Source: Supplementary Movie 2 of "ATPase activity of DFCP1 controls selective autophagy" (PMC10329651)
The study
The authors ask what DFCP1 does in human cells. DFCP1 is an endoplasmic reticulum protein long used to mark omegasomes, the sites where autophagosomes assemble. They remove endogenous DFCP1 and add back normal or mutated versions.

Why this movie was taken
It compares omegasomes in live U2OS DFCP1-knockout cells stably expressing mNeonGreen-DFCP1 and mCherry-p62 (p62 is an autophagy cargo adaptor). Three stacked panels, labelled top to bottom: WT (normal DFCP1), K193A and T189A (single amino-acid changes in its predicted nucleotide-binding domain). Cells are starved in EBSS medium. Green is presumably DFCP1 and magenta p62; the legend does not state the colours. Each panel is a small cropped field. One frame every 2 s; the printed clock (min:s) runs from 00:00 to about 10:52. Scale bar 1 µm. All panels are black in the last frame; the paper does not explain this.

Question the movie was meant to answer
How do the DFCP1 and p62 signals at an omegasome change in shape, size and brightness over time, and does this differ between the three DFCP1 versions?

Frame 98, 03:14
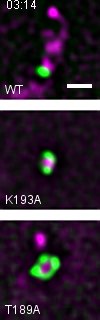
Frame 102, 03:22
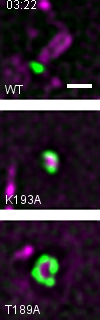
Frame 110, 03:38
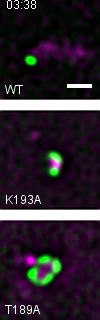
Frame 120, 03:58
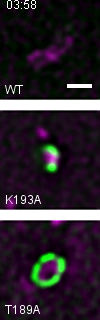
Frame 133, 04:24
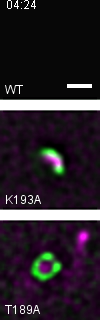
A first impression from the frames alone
Two modes of narrowing: T189A sheds DFCP1 as its ring shrinks, while WT and K193A concentrate it into a bright spot. The T189A ring shrinks from about 1.4 µm to about 0.35 µm without its rim or final spot becoming brighter. The spot at 05:34-05:46 is dimmer than the earlier ring, so total DFCP1 falls along with perimeter. The WT and K193A spots stay at or near display saturation when compact (WT 03:14-03:42, K193A 08:22-10:14). Shrinkage by loss of DFCP1 or PI3P from the rim differs mechanically from a purse-string that retains its DFCP1. The notes treat all three as the same constriction. Saturation and focus prevent a firm claim.

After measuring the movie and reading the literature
Normal DFCP1 rings also lose protein while shrinking
The mutant T189A ring does lose most of its DFCP1 signal as it shrinks, but so did all three normal rings measured, so the proposed two different modes of narrowing do not hold up.

The decisive test, integrated intensity in raw stacks over many sites, cannot be run here. What follows rests on display-scaled movies of 7 distinct sites: 3 WT, 2 T189A, 2 K193A.

An omegasome is a DFCP1-marked ring on the endoplasmic reticulum that narrows as an autophagosome leaves it. The first reader proposed that the T189A ring narrows by losing DFCP1, while WT and K193A gather theirs into a bright spot. The first half is right; the contrast is not.

T189A loses signal. As its ring falls from about 1.5 to 0.4 um, its displayed total falls about tenfold, and the fading spot does not widen, which argues against focus drift. A second T189A site, in Movie 4, also sheds, but its spot brightens to about 1.7 times its old rim, so absence of brightening holds for one of two.

WT loses signal too, at 3 of 3 sites. The movie hides this because the compact spot is clipped. Supplementary Movie 1 shows the same WT site at about half the gain and near-linear scale. There the total falls from about 52k to 19k as the ring becomes a spot, and to 11k by the last frame. When size has halved, WT sites keep 0.35, 0.22 and 0.26 of their maximum and T189A sites 0.30 and 0.29. Exponents of total against size are 1.37-2.11 for WT and 1.59-1.64 for T189A; retention would give zero. WT then fades like T189A. The reader compared the WT spot before this fade with the T189A spot during it.

Against this reading, the Movie 2 WT spot truly is brighter relative to its rim than the T189A spot, 2.16 against 1.17 at the same fractional loss, and the near-linear copy agrees. But the other two WT sites give 1.43 and 1.19 and the other T189A site 1.30, so it looks like site-to-site variation. The Movie 3 early slope is uninformative.

If any version stands apart it is K193A: 0.48 and 0.59 left at half size. That is two sites with tilted, multi-spot shapes, and early shrinkage does not differ clearly. It fits the paper's finding that K193A omegasomes linger at small size and a reviewer's similar comment.

The paper says DFCP1 at the collapsed omegasome disappears, plots diameter and duration, and models both mutants as stalled. I found no published plot of DFCP1 total against size, but with the WT-T189A difference gone little is new. Release of DFCP1 through PI3P turnover is inference; nothing here tests it. Best judgement: shedding at every site measured, the two modes produced by saturation, unmatched stages and site variation (about 80%).

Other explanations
1. Two genuine modes, T189A sheds while WT and K193A retain: about 5%. For: Movie 2 WT spot contrast. Against: 3 of 3 WT sites shed at least as steeply as T189A within error.
2. K193A alone retains more: about 20% as a true mutant effect. For, 2 of 2 sites: 0.48 and 0.59 left at half size against 0.22-0.35 in the five others; spot/rim 2.68 and 2.37 when half is left; half-loss time 226 and 74 s against 34-60 s. Against: n of 2, tilted multi-spot shapes, and over the first quarter of shrinkage its exponents (0.99, 1.13) fall inside the WT range.
3. T189A dimming is focus drift: about 7%. Against: spot does not widen, background noise steady, second site repeats the loss. Not excluded in a single view. K193A's own final drop (f305-314) does come with broadening, radius of gyration 5.3 to 6.8 px, so it may be partly focus.
4. Photobleaching: about 3%. Totals rise to maximum size and then halve within 34-60 s at WT and T189A sites, starting at different clock times.
5. Change of ring tilt on collapse may raise WT spot brightness: plausible, not tested.

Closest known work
Nearest: PMC10329651 (source; passages and figures opened): same sites, reports narrowing, disappearance of DFCP1 and mutant delay; does not relate DFCP1 total to size. PMC10761139 (authors' commentary, passages opened): constriction to one or two DFCP1 dots, delayed in mutants. PMC9562894 (passages opened): DFCP1 omegasomes shrink and disappear; no DFCP1 amounts or mutants in what I read. PMC8143212 (passages opened): intensity curves for ATG13, a different protein, with rapid rise and steep fall. PMC7579975 (passages opened): review, local PI3P turnover at omegasomes by kinase and MTMR3. PMC11555699 (review passages opened). Left as new: only the plot of DFCP1 signal against size in 7 sites, which quantifies an already described disappearance.

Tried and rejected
Display sums alone: compact spots clip, so not used alone; area matching kept as support only, since area depends on brightness. Clipping reconstruction: validated by artificially clipping Movie 1 at 2.3x gain, total recovered within about 6%, but tested only on the WT site and not on the mutants. My first statement that T189A behaves alike in Movie 4 was too strong: it sheds alike but its spot brightens to about 1.7x its rim, so I narrowed it. First exponents changed with fitting range; a check gives three ranges and bootstrap, and Movie 3 early slope is uninformative. Movie 4 WT has a bright neighbour, so its analysis stops at f78. Movie 3 contains some clipping and about 33 constant label pixels. Focus: spot width and noise. Bleaching rejected by timing.

